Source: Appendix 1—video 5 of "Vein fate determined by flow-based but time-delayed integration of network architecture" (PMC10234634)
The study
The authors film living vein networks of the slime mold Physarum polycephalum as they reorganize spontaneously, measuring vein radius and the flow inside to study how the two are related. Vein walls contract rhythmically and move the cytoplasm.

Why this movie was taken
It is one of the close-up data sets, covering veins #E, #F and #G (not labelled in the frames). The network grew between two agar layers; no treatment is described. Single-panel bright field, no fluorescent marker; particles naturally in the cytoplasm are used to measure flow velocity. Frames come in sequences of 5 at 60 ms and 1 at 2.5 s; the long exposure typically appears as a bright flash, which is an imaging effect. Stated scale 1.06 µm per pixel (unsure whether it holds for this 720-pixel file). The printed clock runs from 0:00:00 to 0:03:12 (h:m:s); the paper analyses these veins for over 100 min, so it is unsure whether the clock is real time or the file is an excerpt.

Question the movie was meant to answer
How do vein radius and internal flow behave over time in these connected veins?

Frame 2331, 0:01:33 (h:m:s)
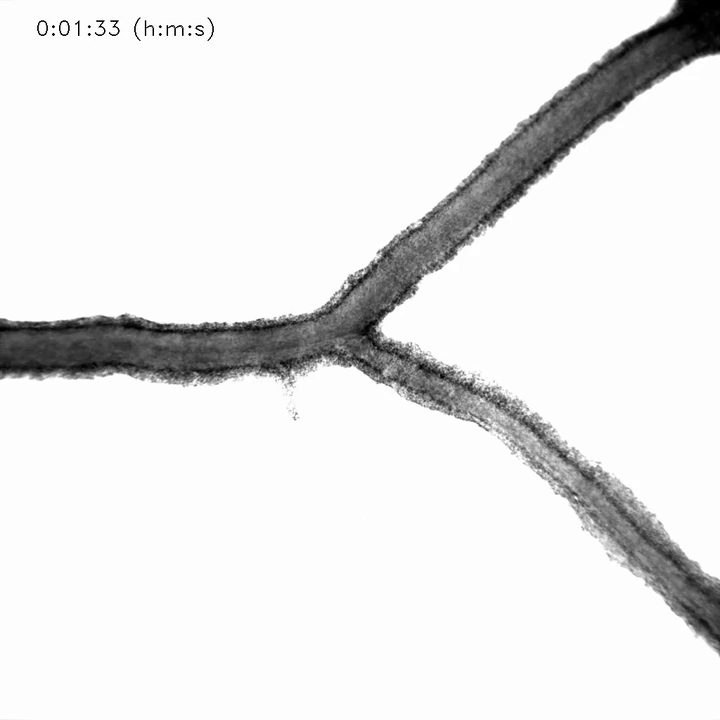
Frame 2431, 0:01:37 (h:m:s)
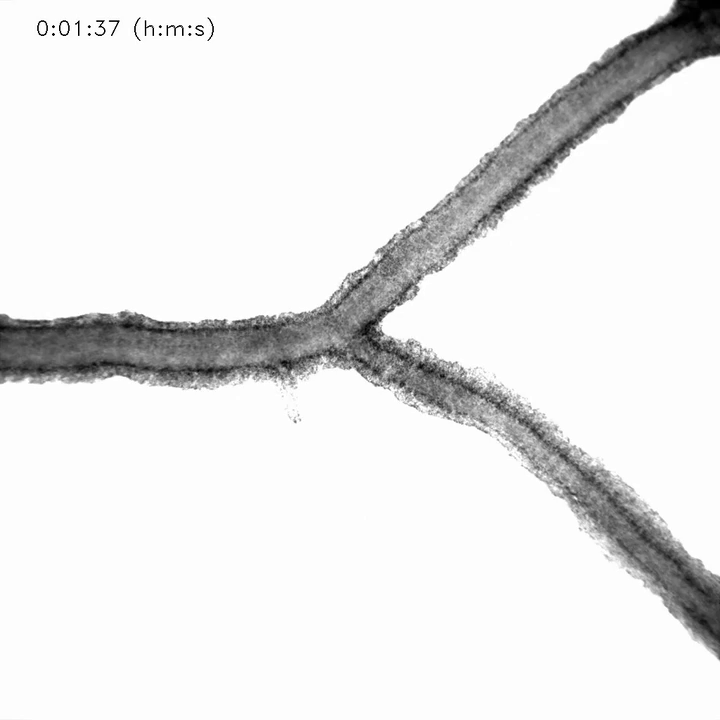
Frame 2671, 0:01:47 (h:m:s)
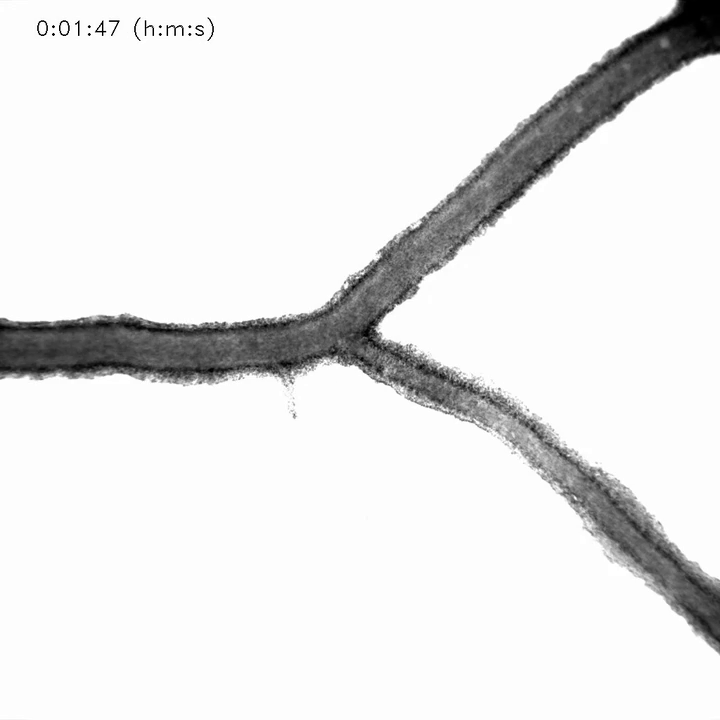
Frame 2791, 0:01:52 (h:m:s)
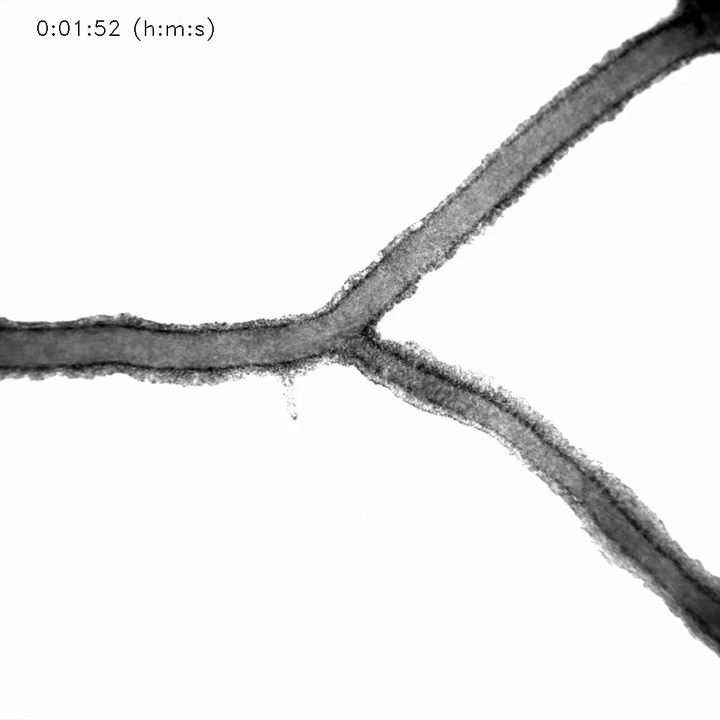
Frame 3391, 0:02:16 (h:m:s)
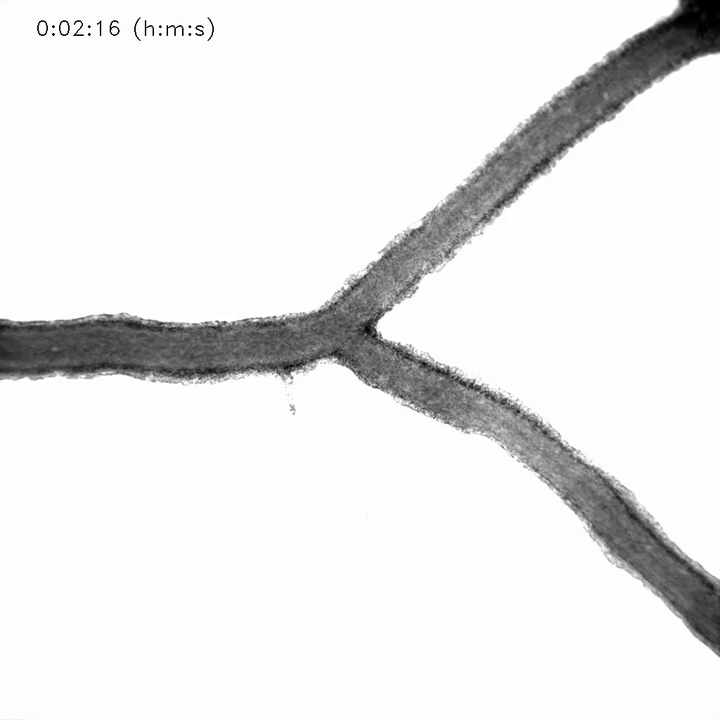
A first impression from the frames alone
The shared vein appears to change partner, from the straight branch to the curved branch. Seen: at frame 2327 the shared vein and straight branch are both dark, and streaks join them past the mouth of a pale, narrow curved branch. At frames 4101-4243 and 4451 the shared vein and curved branch are dark, while the straight branch is paler. A dark line then runs from the fork apex across the straight branch's mouth. Inference: the streamline boundary between moving and slower fluid has flipped sides, so the main exchange route switched after the curved branch regained width. The notes treat the recovery, the bypass and the later out-of-phase filling separately; together they suggest a route switch at a node whose topology does not change. A phase shift between branches, without a lasting change in transport share, could look similar.

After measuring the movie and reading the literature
A stalled slime-mold side vein rejoins the flow
At one three-way vein junction in a slime mold, fluid moved mainly between the shared vein and the straight branch while the curved branch was almost still; the curved branch then began to flow and became closely coupled to the shared vein, although the straight branch kept flowing too.

The first reader saw the shared vein change partner at a Y-junction. The test that would decide this, flux share per cycle, could not be run: the decoded file lacks the fast bursts. What follows is one node in one specimen.

From about frame 1600 the shared vein and straight branch work as one bent conduit, with streaks passing a closed-looking curved mouth. I compared lumen texture between successive kept frames. The curved mouth is almost still in all 17 blocks from 960 to 2999 (similarity 0.86-0.96). It then starts to move, and stays at 0.33-0.57 from block 3360 or so onward. The straight branch and shared vein had started earlier, together, near 1560-1680. Outer-wall texture stays at 0.96-0.99, so focus and drift are not responsible. No vacuole was detected in the curved branch before frame 3360, and 18 detections followed.

The grey level of the shared vein follows the straight branch in frames 2100-3000 (0.92 against 0.12) and the curved branch in 3840-4793 (0.91 against 0.65). But it already favoured the curved branch in 840-1680 (0.80 against 0.41), when flow was weak. So this is not one simple switch. Nor does the straight branch drop out: its texture changes to the end, at about the same level as the curved branch's, so this test does not rank them.

The dark line is not a fixed fold. It lies across the straight mouth, along the shared vein or across the shared mouth at different moments. It is brief at the straight mouth, and its automatic index does not rise there on average. Of five named frames, four show the claimed pairing; 4449 does not. A phase shift also develops between the branches, which alone could not make still fluid move.

The paper's shear curves fit the sequence if curved is #E and straight is #F: #F rises first, #E later, to about 5/s near 20 min, while #F dips. Eye-read values suggest #E led only for a time. The letters are inferred and #G does not balance, so this is weak support. #E's shear rises near minimum radius, so widening as the cause is untested and perhaps the wrong order.

One of two other junction movies shows a nearly still vein beside moving ones. The only paper opened, the source, plots each vein separately; the passages read do not describe the node. I did not open the main figures. I judge this an ordinary but clear new example of flow redistribution: recruitment of a stalled branch, seen; a switch of the main route, unproven.

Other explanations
1. Only a phase shift between branches. For: curved-straight width correlation at zero lag falls from 0.85 (0-1680) to 0.19 (3400-4793), best lag 72 frames; grey-level pairing alone could arise this way. Against as sole cause: it does not make still fluid move. Sole cause 7%; contributor likely.
2. Fixed wall fold as the dark line. Against: line absent or elsewhere within the same cycle. 4%.
3. Focus, brightness or flash artefact. Against: wall texture 0.96-0.99, flash frames excluded, widths continuous across flashes. 3%.
4. Very slow flow in the curved branch hidden by cortex lying above the lumen. For: the test sees overlying cortex too, and #E's shear in the paper is small but not zero. Changes 'still' to 'nearly still', not the sequence. 35%.
5. Three-way sharing with no change of majority share: not excluded, about 50%.

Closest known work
PMC10234634 (source; the only paper opened). Same movie: per-vein shear and radius for #E-#G, flow redistribution by Kirchhoff's laws, competition of parallel veins. Left as new: the node-level sequence (both branches start flowing at different times, then share the node). Not opened, abstracts seen only: PMC3734023 (sol-gel state set by shear in amoeba extract), PMC8782570 (many contraction modes in Physarum networks), PMC3935870 (algorithm in which tube diameter adapts to flux). Five searches found no description of this event; a limited search.

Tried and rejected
Velocimetry in bursts: impossible, only every 8th frame kept; reopening the movie refused. Axial kymographs for signed velocity: interval too coarse. Dark-wall spacing as lumen width: fails late when streaks are taken for walls. Automatic dark-line index: noisy and its late mean goes against a persistent line at the straight mouth. Printed clock as real time: rejected, one contraction would last 17 s.

